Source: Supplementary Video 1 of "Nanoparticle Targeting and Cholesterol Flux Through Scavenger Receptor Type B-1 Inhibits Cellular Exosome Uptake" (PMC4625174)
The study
The authors work with cultured A375 human melanoma cells and ask how a synthetic, gold-cored mimic of high-density lipoprotein (HDL NP) acts on its receptor, scavenger receptor type B-1 (SR-B1), and on the cells' uptake of exosomes. SR-B1 is a cell-surface receptor that exchanges cholesterol with HDL.

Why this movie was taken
It is the untreated control, to be compared with a movie of cells given 30 nM HDL NP for 24 hours. Live A375 cells stably express SR-B1 fused to GFP; the single fluorescence channel is shown in greyscale, so bright signal reports where GFP-SR-B1 is. The paper calls the bright spots GFP-SR-B1 domains. This is the raw movie, without the segmentation outlines used in a companion video. Confocal time-lapse, one frame every 2 s for 2 min (61 frames), one panel, 512 by 512 pixels. No clock or scale bar is printed, and the pixel size is not given.

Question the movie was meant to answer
In untreated cells, how are the GFP-SR-B1 domains distributed, how large and bright are they, and how, if at all, do they move over two minutes?

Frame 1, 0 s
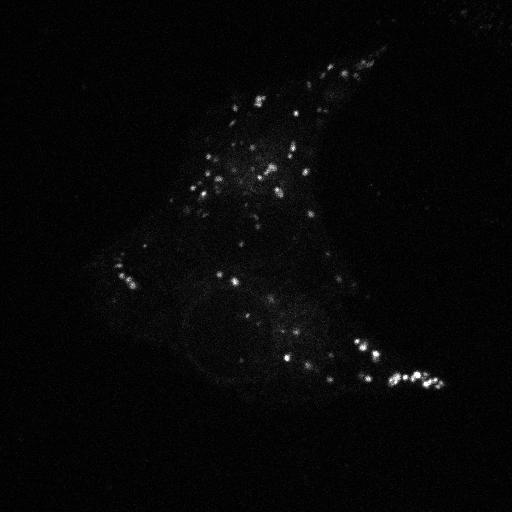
Melanoma cells use SR-B1, an HDL receptor that spans the membrane twice, to exchange cholesterol with lipoproteins docked on its large outer loop. In other work, SR-B1 concentrates in caveolae in some cell types and in caveolin-free rafts in others, and some of it passes through the endosomal recycling compartment (PMC3795453). The HDL mimic binds this receptor, but its gold core replaces the normal cholesterol-ester cargo, so the study can ask how engaging SR-B1 alters its membrane domains and exosome uptake. This untreated movie sets the baseline for domain size, brightness and mobility.

At the start, the A375 cell holds most of its detectable GFP-SR-B1 in about 80 separate domains, mostly small and widely varied in brightness. The most numerous group fills the upper cell body. The brightest crowd almost end to end in the tapering lower protrusion; those in the upper protrusion are dimmer, and a short row lies near the left-hand edge. A weak diffuse signal fills the cell body, rims two dim round areas that are probably nuclei, and thickens beside each, probably in ER or juxtanuclear membranes. Two nuclei mean either one binucleate cell or two touching cells. One optical section cannot separate surface domains from endosomes beneath, though those over the cell interior could well be vesicles. Their motion will help test this.

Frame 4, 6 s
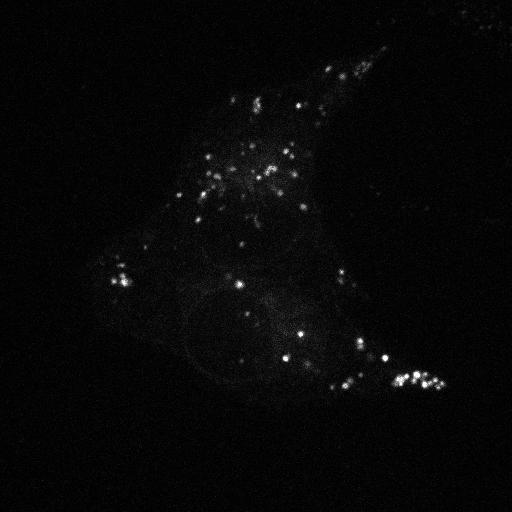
The untreated cells keep their SR-B1 domains in two mobility states: some travel within seconds while others barely leave their place. At the base of the lower protrusion, one bright domain advances toward the tip while a nearby pair draws back toward the cell body, shifting by several spot widths. In the upper cell body, another moves steadily to the margin. If the lower nucleus is about 12-15 µm across, these speeds are a few tenths of a µm per second. Such quick, directed, two-way travel probably reflects motor-driven vesicles on microtubules, which favours endosomal carriers over surface rafts for this mobile set.

Several domains near the lower nucleus stay put, and the crowd in the lower protrusion rearranges only slightly, perhaps tethered or confined by the narrow process. The left-hand row gathers into a tighter cluster. Beside the lower nucleus, one domain brightens and another fades, more likely by moving through the optical section than by gaining or losing receptor.

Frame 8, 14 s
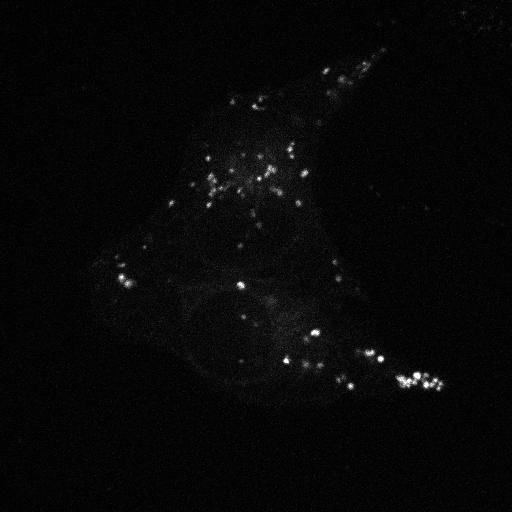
The mobile SR-B1 domains switch direction and pace, as expected of vesicles pulled alternately by opposing motors. At the base of the lower protrusion, a second pair, which had barely moved before, now advances toward the tip while the single domain ahead of it edges back. The pair that had drawn back, on the opposite margin, stalls and creeps slightly tipward. Another domain travels inward along the left side to the crowded upper cell body, speeding up in the last few seconds, and two on the right margin separate. Beside the lower nucleus, a domain dims, recovers and shifts toward the protrusion, probably by dipping out of focus. The bright domain near the upper margin shrinks to a faint blur between 10 and 12 s. The blur favours leaving focus, although fusion with the membrane cannot be excluded.

The domains beside the lower nucleus and the outer protrusion-tip crowd barely shift, so both mobility states persist.

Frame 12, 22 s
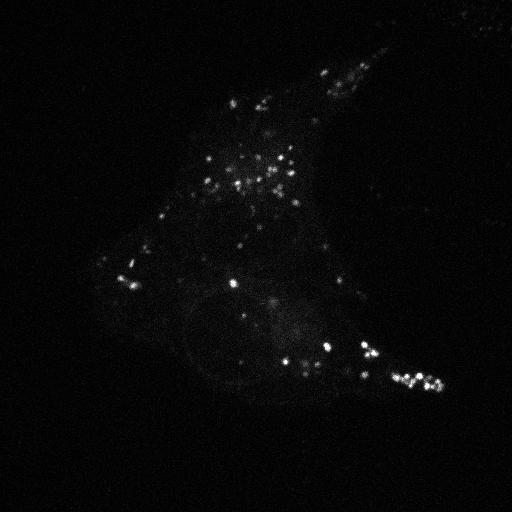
The cell keeps its SR-B1 carriers as separate units even when they meet. At the base of the lower protrusion, the advancing pair meets the retreating single domain by 16-18 s. They stay resolvable as three spots, and by 22 s one has pulled away toward the margin, so this looks like brief contact rather than fusion. At the upper margin, a second domain appears beside another at 20 s and one brighter spot remains at 22 s; overlap or fusion could explain that.

Travel still comes in bursts. The bright domain beside the lower nucleus stalls, then accelerates toward the protrusion. Another below it creeps back, then apparently jumps tipward between 20 and 22 s, at over 1 µm/s on the assumed nuclear size if it is the same domain. That is within motor-transport range and too fast and directed for a drifting raft. A carrier on the upper right heads inward, while one on the left moves outward. The protrusion-tip crowd again holds its place.

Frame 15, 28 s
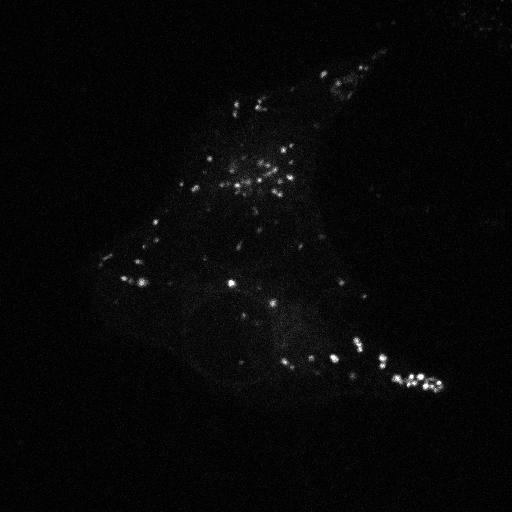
The cell's SR-B1 carriers change partners without visibly merging. At the base of the lower protrusion the pair separates: by 26 s one member sits beside the single domain at the margin, and those two draw back toward the cell body. The other meets the domain arriving from below, and by 28 s they lie side by side nearer the tip. The neighbours part in opposite directions within seconds, so each probably has its own motors and tracks, with the narrow process forcing close passes; brief tethering remains possible.

At the upper margin, the bright spot resolves into two at 28 s, favouring overlap over the earlier fusion option, although fusion followed by fission could look the same.

The bright domain beside the nucleus advances toward the protrusion mostly between 24 and 26 s, then stalls. A blurred domain above it sharpens at 28 s, probably rising into focus. Carriers along the upper left drift outward, while the protrusion-tip crowd stays confined.

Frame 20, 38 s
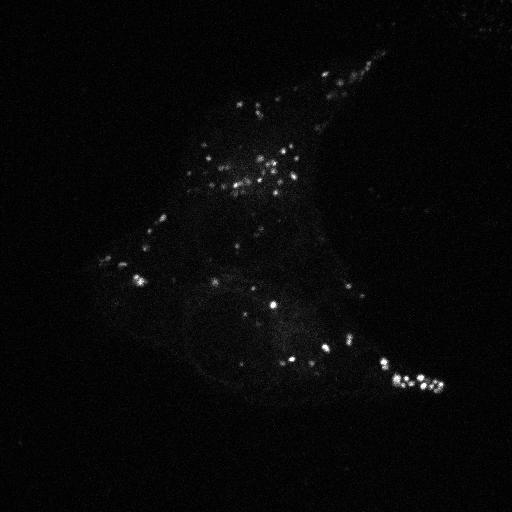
The cell sends some SR-B1 carriers outward while others stall or reverse. One runs along the left margin from the upper cluster toward the left-hand row, averaging about 0.6 µm/s over 10 s on the assumed nuclear size but pausing at 32-34 s. Such run-and-pause travel fits microtubule transport. Ahead of it, a slower carrier in that row closes on its bright neighbour, reaching it by 36-38 s. Beside the lower nucleus, the bright paired carrier that had advanced toward the protrusion turns back until 32 s, dimming on the way, then wavers.

In the upper protrusion, a ring-like cluster opens by about 34 s into spots strung along the process. It was probably a group of small carriers, though a reshaped endosome is possible.

At the base of the lower protrusion, the marginal group shows three spots at 30 s, one clear spot by 32 s and two at 38 s, probably as members leave and re-enter focus. The pair nearer the tip stays together throughout, which strengthens the case for tethering or shared confinement. Above the lower nucleus, a bright domain drifts left and a smaller one meets it. The remaining spot dims by 38 s, so defocus fits better than simple fusion.

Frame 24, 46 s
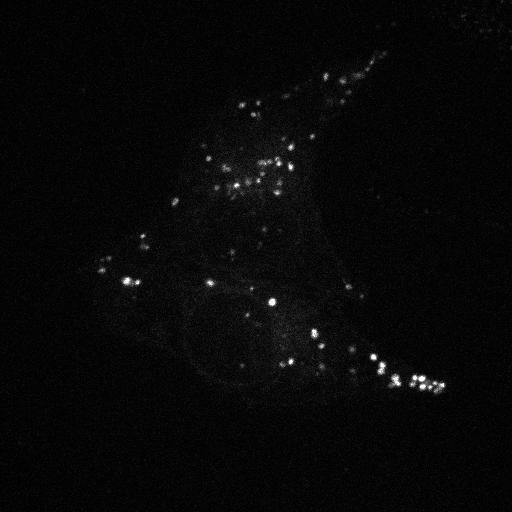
The cell sorts neighbouring SR-B1 carriers in opposite directions. At the base of the lower protrusion, the marginal doublet splits by 40 s. One member runs inward and slows; the bright paired carrier beside the nucleus also runs inward, at about 0.6 µm/s on the assumed nuclear size, then turns tipward after 44 s. The other member of the doublet moves tipward, pauses at 40-42 s, then covers about 2.5 µm in 2 s and joins the row behind the crowd. Separation this quick weakens lasting tethering for that doublet and fits independent engagement of opposing motors. Dim domains then appearing in the vacated stretch have probably risen into focus.

On the left, the carrier that had run outward stalls, then reverses toward the upper cluster, fastest after 44 s, while a fainter one reaches the cell edge. The two that met in the left-hand row resolve again by 42 s, so that meeting was probably contact, not fusion.

The tip crowd is less static than I described: a gap opens near its base by 40 s and persists, although its outermost domains hold their place.

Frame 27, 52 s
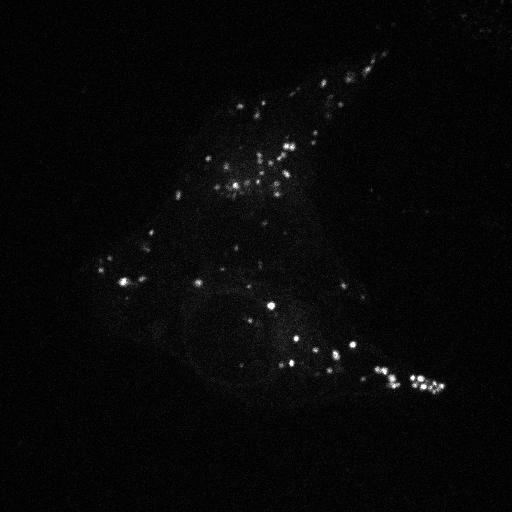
The cell passes SR-B1 carriers by one another at the base of the lower protrusion. A bright paired domain near the nucleus moves steadily tipward at about 0.7 µm/s on the assumed nuclear size. The smaller carrier ahead of it first advances, touches it at 50 s, then slips past and continues inward. This again fits opposing motors on nearby tracks, without visible fusion.

Farther out, a bright carrier appears to run inward nearly 3 µm between 46 and 48 s, then slows sharply. However, a dim domain already lay near its stopping place, so exchange through the optical section could mimic part of this jump. Beside the nucleus, another domain brightens almost in place, probably by rising into focus. One at the nucleus's upper edge blurs, then sharpens farther left.

The left-hand row's close pair separates, again favouring contact over fusion. The tip crowd and its basal gap persist.

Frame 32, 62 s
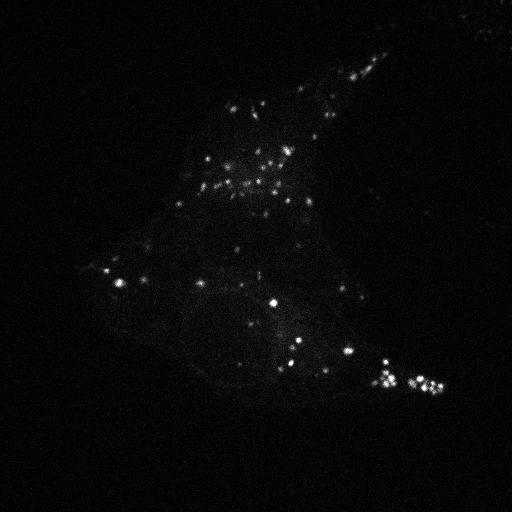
The cell returns SR-B1 carriers along its left margin to the upper cluster while others leave by the opposite side. Two on the left run inward in file; the rear one, dimming on the way, probably averages about 1 µm/s (assumed nuclear size) until 58 s, then stalls. On the right, a bright carrier heads out and down along the margin at about 0.6 µm/s, slowing after 60 s. Both fit motor transport.

At the base of the lower protrusion, the tipward pair reaches the single carrier by 56-58 s, and one compact doublet edges back inward from there. Its total brightness matches the pair alone, well below pair plus single, and the single was dimming as they met. It therefore probably left focus, and fusion is not supported. The small inward carrier passes another bright domain beside the nucleus, touching it at 58 s.

At the upper margin, a domain trails a thin tail, together about 2 µm long, toward the cell edge from about 54 s; in the upper protrusion another stretches along the process from 52 s. Both last to 62 s, so short tubules or membrane folds are possible.

Small domains bridge the gap behind the tip crowd at 56-58 s, then it reopens as those behind it bunch together. The outermost domains still hardly move.

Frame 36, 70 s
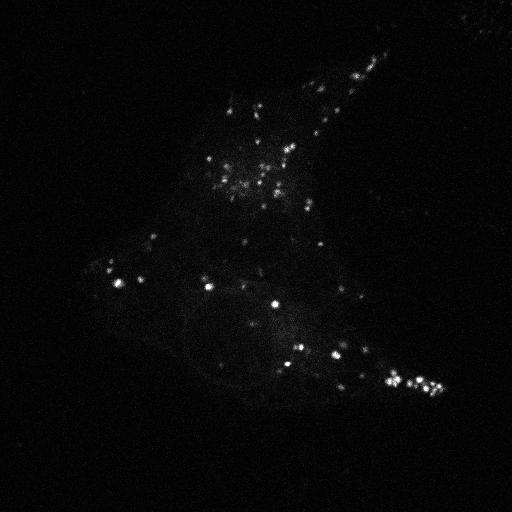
The cell now withdraws SR-B1 carriers from the rear of the tip crowd. One pauses, then runs inward along the margin from 64 s at about 0.6 µm/s (assumed nuclear size), dimming by 70 s as it probably leaves focus. Another moves inward, stalls, then appears to cover about 3.5 µm in the last 2 s. The carriers left behind bunch and edge tipward, narrowing the basal gap, while the outermost domains hold.

The compact doublet retreats until 66 s, then stalls and turns tipward with its brightness unchanged, so it behaves as one linked pair or one elongated endosome. A blurred domain left behind it at 64-66 s is probably the single carrier it had met, still out of focus.

Outward traffic continues elsewhere. On the left margin, a carrier, probably one of those that had run inward, leaves the upper cluster at about 1 µm/s until 66 s, then slows. On the right, another crosses to a nearly stationary neighbour and settles beside it, perhaps captured at a shared site. At the lower nucleus's upper-left edge, blurring then brightening at 64-66 s probably reflects focus. The upper-margin tail persists, too long for motion blur.

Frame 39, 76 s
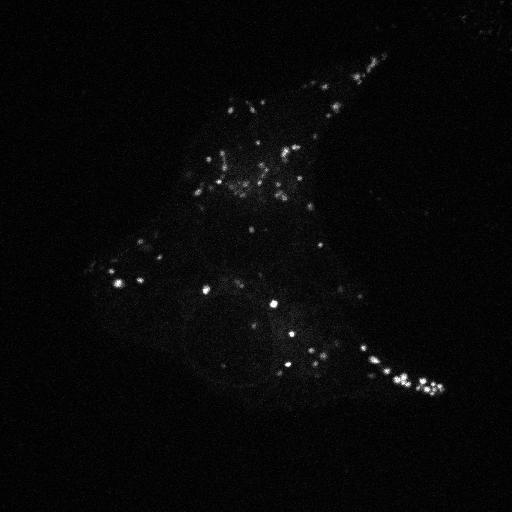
The cell now sends SR-B1 carriers out to the tip crowd. At the base of the lower protrusion, the compact doublet creeps tipward, then accelerates, covering about 3.5 µm between 74 and 76 s (nearly 2 µm/s, assumed nuclear size) and passing a slow marginal carrier. It stays compact and equally bright while reversing and speeding up, as expected of two linked vesicles or one elongated endosome with outward motors now dominant. The carriers behind the crowd spread into a file as the rearmost edges inward and the rest tipward; the outermost domains hold.

Beside the nucleus, a small carrier separates from its bright partner: the bright one retreats toward the nucleus while the other probably heads tipward. On the right margin, a pair draws together at 72 s, then one leaves toward the upper cluster at over 1 µm/s. If this is the pair I thought captured, the capture was brief.

In the upper cluster, domains appear linked by a thin strand at 76 s, possibly a tubular endosome, though motion during scanning could draw it out.

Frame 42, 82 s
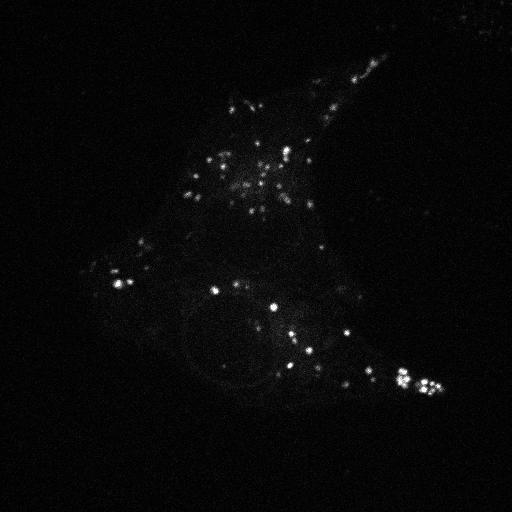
The cell delivers one SR-B1 carrier to the tip crowd while withdrawing others. The compact doublet runs another 3 µm tipward by 78 s (about 1.5 µm/s, assumed nuclear size), passes a single carrier and joins the crowd's rear group by 80 s. The passed carrier retreats at about 0.4 µm/s, and the marginal one pauses, then leaves inward at about 0.7 µm/s. Their departure empties the file into two compact groups; the outermost domains hold. Arrival followed by stalling suggests a local holding site, perhaps docking or simple crowding.

Beside the nucleus, the small carrier I thought headed tipward probably runs inward, touches a bright stationary one at 80 s and resolves beside it. Another brightens while drifting inward, probably entering focus.

A carrier crosses the upper probable nucleus to its edge beneath the upper cluster, slowing on arrival, so it probably passes above or below the nucleus. The upper cluster's strand separates into spots by 78 s, consistent with aligned carriers or a tubule breaking. A new strand joins two spots in the upper protrusion at 82 s, so tubular endosomes remain possible.

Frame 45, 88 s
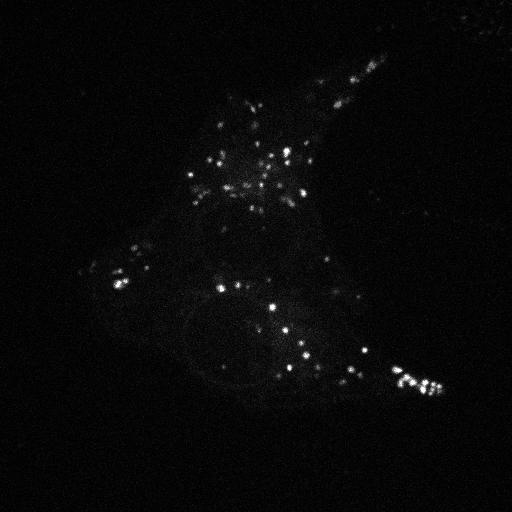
The cell reverses the marginal SR-B1 carrier at the base of the lower protrusion. It edges inward until 84 s, then runs about 3.5 µm tipward by 86 s (about 1.7 µm/s, assumed nuclear size) and slows. It passes a retreating carrier and its faint companion, which keep moving inward at 0.3-0.5 µm/s. Opposite travel on neighbouring paths again fits separate motors, and the sharp reversal fits a switch in which motor dominates.

Beside the nucleus, the touching pair parts by 84 s, one inward and one tipward, so this was contact rather than fusion. In the tip crowd, the rear group stretches into a file that closes the gap while its last member edges inward; the outermost domains hold.

A dim carrier leaves the upper cluster and crosses the probable second nucleus, so it probably passes above or below it. The upper protrusion's strand resolves into spots by 84 s, leaving tubule and aligned carriers equally possible.

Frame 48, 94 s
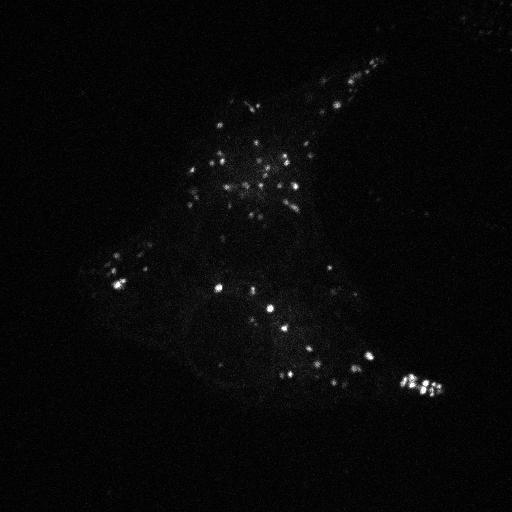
The cell withdraws the last SR-B1 carrier of the tip crowd's file while sending others tipward from the nucleus. The elongated carrier moves inward at about 0.5 µm/s (assumed nuclear size) until 92 s, then at about 1.4 µm/s, while those left behind bunch up. Its shape and brightness match the doublet delivered at 80 s; if it is the same one, the holding site I suggested retained it only briefly. It stops beside the place the marginal carrier held at 92 s. That carrier was dimming and has probably moved aside toward a faint spot about 2.5 µm away, so the two are never seen to overlap.

Beside the nucleus, one carrier covers about 2 µm tipward by 90 s and stalls where a dim domain already lay; its neighbour waits, then follows only after 92 s. This staggered start fits separate motor engagement. Another runs around the upper nuclear edge at about 0.4 µm/s, while two bright domains nearby barely move.

On the left, a carrier rejoins the outer row, fastest at 90-92 s. In the upper cluster, aligned spots blur into a short bar at 92 s and partly resolve by 94 s, so a tubular endosome remains possible.

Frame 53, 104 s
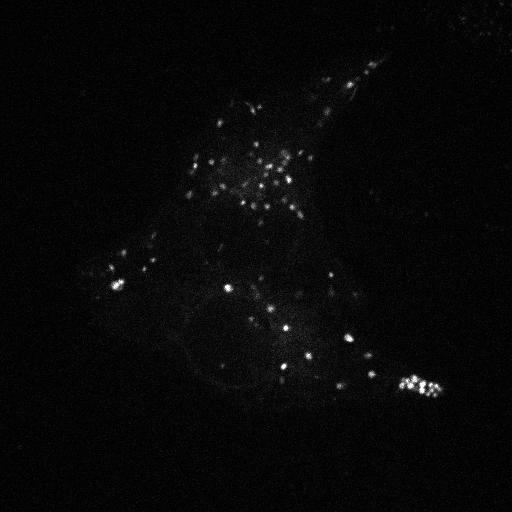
The cell pulls its bright SR-B1 carrier back from the base of the lower protrusion while sending smaller ones tipward past it. The bright carrier steps inward, rebounds by 98 s, then retreats at about 0.8 µm/s (assumed nuclear size), compact and unchanged in brightness. A dimmer carrier, probably the marginal one it had approached, moves tipward by a separate path and stalls after 100 s, so the two passed without fusing. A faint carrier ahead probably joins the tip crowd by 102 s, at about 1 µm/s.

Beside the nucleus, the follower passes its stalled neighbour and accelerates to about 1.4 µm/s after 100 s, while the neighbour turns inward. This again fits separate motors. One bright domain there dims in place, probably leaving focus, and another only creeps sideways.

The tip crowd packs more closely as its outer members hold. In the upper cluster, a bar resolves into three aligned spots that persist, favouring separate carriers; a fine curved strand in the upper protrusion leaves tubules possible.

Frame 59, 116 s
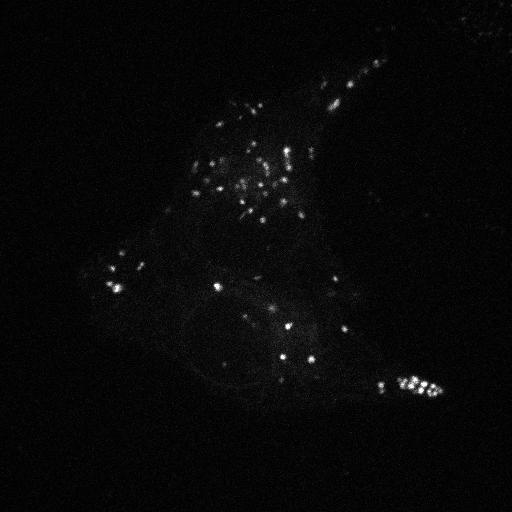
The cell trades SR-B1 carriers at the base of the lower protrusion. One carrier runs tipward at up to about 1 µm/s (assumed nuclear size), passes a bright neighbour by 110 s and slows short of the tip crowd. That neighbour creeps inward until 110 s, reverses, and settles against it as a tight pair by 116 s. A third carrier lies just behind the tip crowd at 106 s and is probably the follower from beside the nucleus, equally bright, after a final dash of about 2 µm/s. It reverses there, edges inward, then accelerates to about 1.4 µm/s, which again fits opposing motors on one carrier.

The large bright carrier retreats until 110 s and is gone at 112 s. It probably left focus, though membrane fusion cannot be excluded. The third carrier ends almost where the bright one vanished, but its continuous track shows it is a different carrier.

Beside the nucleus, the dimmed domain recovers by 112-114 s and fades again almost in place, supporting focus changes. In the upper protrusion, spots condense into an elongated domain that persists from about 110 s. That is too lasting for scan-motion blur, leaving a short tubule or touching carriers. The outer tip crowd holds.

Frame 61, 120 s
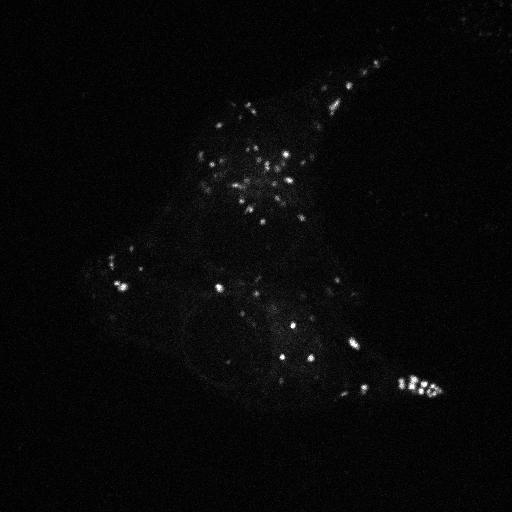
The cell turns its SR-B1 carriers outward again as the recording ends. At the base of the lower protrusion, a large bright carrier reappears at 118 s beside the one that had run inward. It returns close to where it was lost at 112 s with about the same brightness, so it is probably the same carrier, which favours defocus over membrane fusion. The two then run tipward together as an elongated body, at about 1.2 µm/s on the assumed nuclear size. On the opposite margin the tight pair, its smaller member dimming, leaves the tip crowd, moving inward faster after 118 s behind a dimmer carrier.

In the upper cluster, a linear group breaks up by 120 s, leaving one bright spot and favouring separate carriers there. The upper protrusion's elongated domain persists, still a possible tubule. Domains beside the nucleus and the outermost tip domains barely shift.

Over two minutes, then, the untreated cell keeps many compact domains in bursts of two-way, probably microtubule-based travel, while others stay confined. Brightness changes were mostly consistent with focus, so receptor gain or loss was not established.

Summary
Melanoma cells use SR-B1 to exchange cholesterol with HDL. In other work the receptor occupies cholesterol-rich membrane domains and also passes through endosomes (PMC3795453). Here the untreated cell, with two probable nuclei (binucleate, or two touching cells), keeps its detectable GFP-SR-B1 in about 70-80 compact domains from 0 to 120 s, concentrated in an upper cluster, a left-hand row and the lower protrusion.

Some domains barely move, notably beside the lower nucleus and at the protrusion tip. Others pause, run and reverse, typically at 0.3-2 µm/s if that nucleus is 12-15 µm across. Neighbours pass in opposite directions (16-28, 46-52, 82-88 s), so opposing motors probably pull endosomal carriers along microtubules. HDL-bearing vesicles elsewhere travel at about 0.5 µm/s and need microtubules (PMC3795453). Most meetings resolve into separate spots. One bright paired carrier moves back and forth from about 22 s, joins the rear of the tip crowd at 80 s and probably leaves it at 88 s. That rear group gains and loses members, with gaps at 40-62 s and near 82 s, while the outermost domains hold. The bright carrier vanishes at 112 s and probably returns at 118 s, favouring defocus over membrane fusion.

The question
Partly answered. The untreated cell distributes SR-B1 domains widely but unevenly: the upper cluster is the most numerous group, and the lower protrusion holds the brightest, crowded at its tip (0, 28, 62, 88 and 120 s). Most are small, with a half-maximum width near one-twentieth of the nuclear width (about 0.6 µm, close to the optical limit). Without a pixel size, absolute sizes and speeds are estimates; clipped signal in the brightest spots and focus changes limit brightness.

Many domains move in two-way bursts while others stay confined (for example 14-28, 74-88 and 116-120 s). About a fifth shift more than two spot widths in 10 s. The same tracking finds about 6% in the companion HDL NP movie and about 10% after exosomes, but each is one field at unknown scale, so this alone does not establish an HDL NP effect. This movie also cannot separate surface domains from endosomes.

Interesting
First, the outermost tip domains hold within about one spot width of the slow whole-field drift while those behind exchange. The tip may retain carriers by docking, or simply crowd them where tracks end. I am confident of the pattern, not the cause. Photobleaching the tip, a surface-quenchable tag and actin or microtubule drugs would distinguish these.

Second, the bright paired carrier keeps its shape and brightness through several reversals (about 22-110 s), even after meeting a single carrier at 56-58 s, so it did not visibly absorb it. It may be two linked vesicles or one large endosome. Confidence is moderate for its identity, since it passes through the crowd at 80-88 s, and low for its nature. Two-colour labelling of Rab5, Rab7 and SR-B1, with faster super-resolution imaging, could test this.

Third, elongated domains are not all transient. One at the upper margin keeps a thin tail, about 2 µm long in all, from about 54 s to the end; others in the upper protrusion last from 52 to about 86 s and from 110 s. They could be tubular endosomes, membrane folds, touching carriers, or vesicles stretched by opposing motors, as seen in vitro (PMC10662051). Confidence is high for persistence of the upper-margin tail, low for identity. Faster volumetric imaging with a sorting-nexin marker, then correlative electron microscopy, would decide.

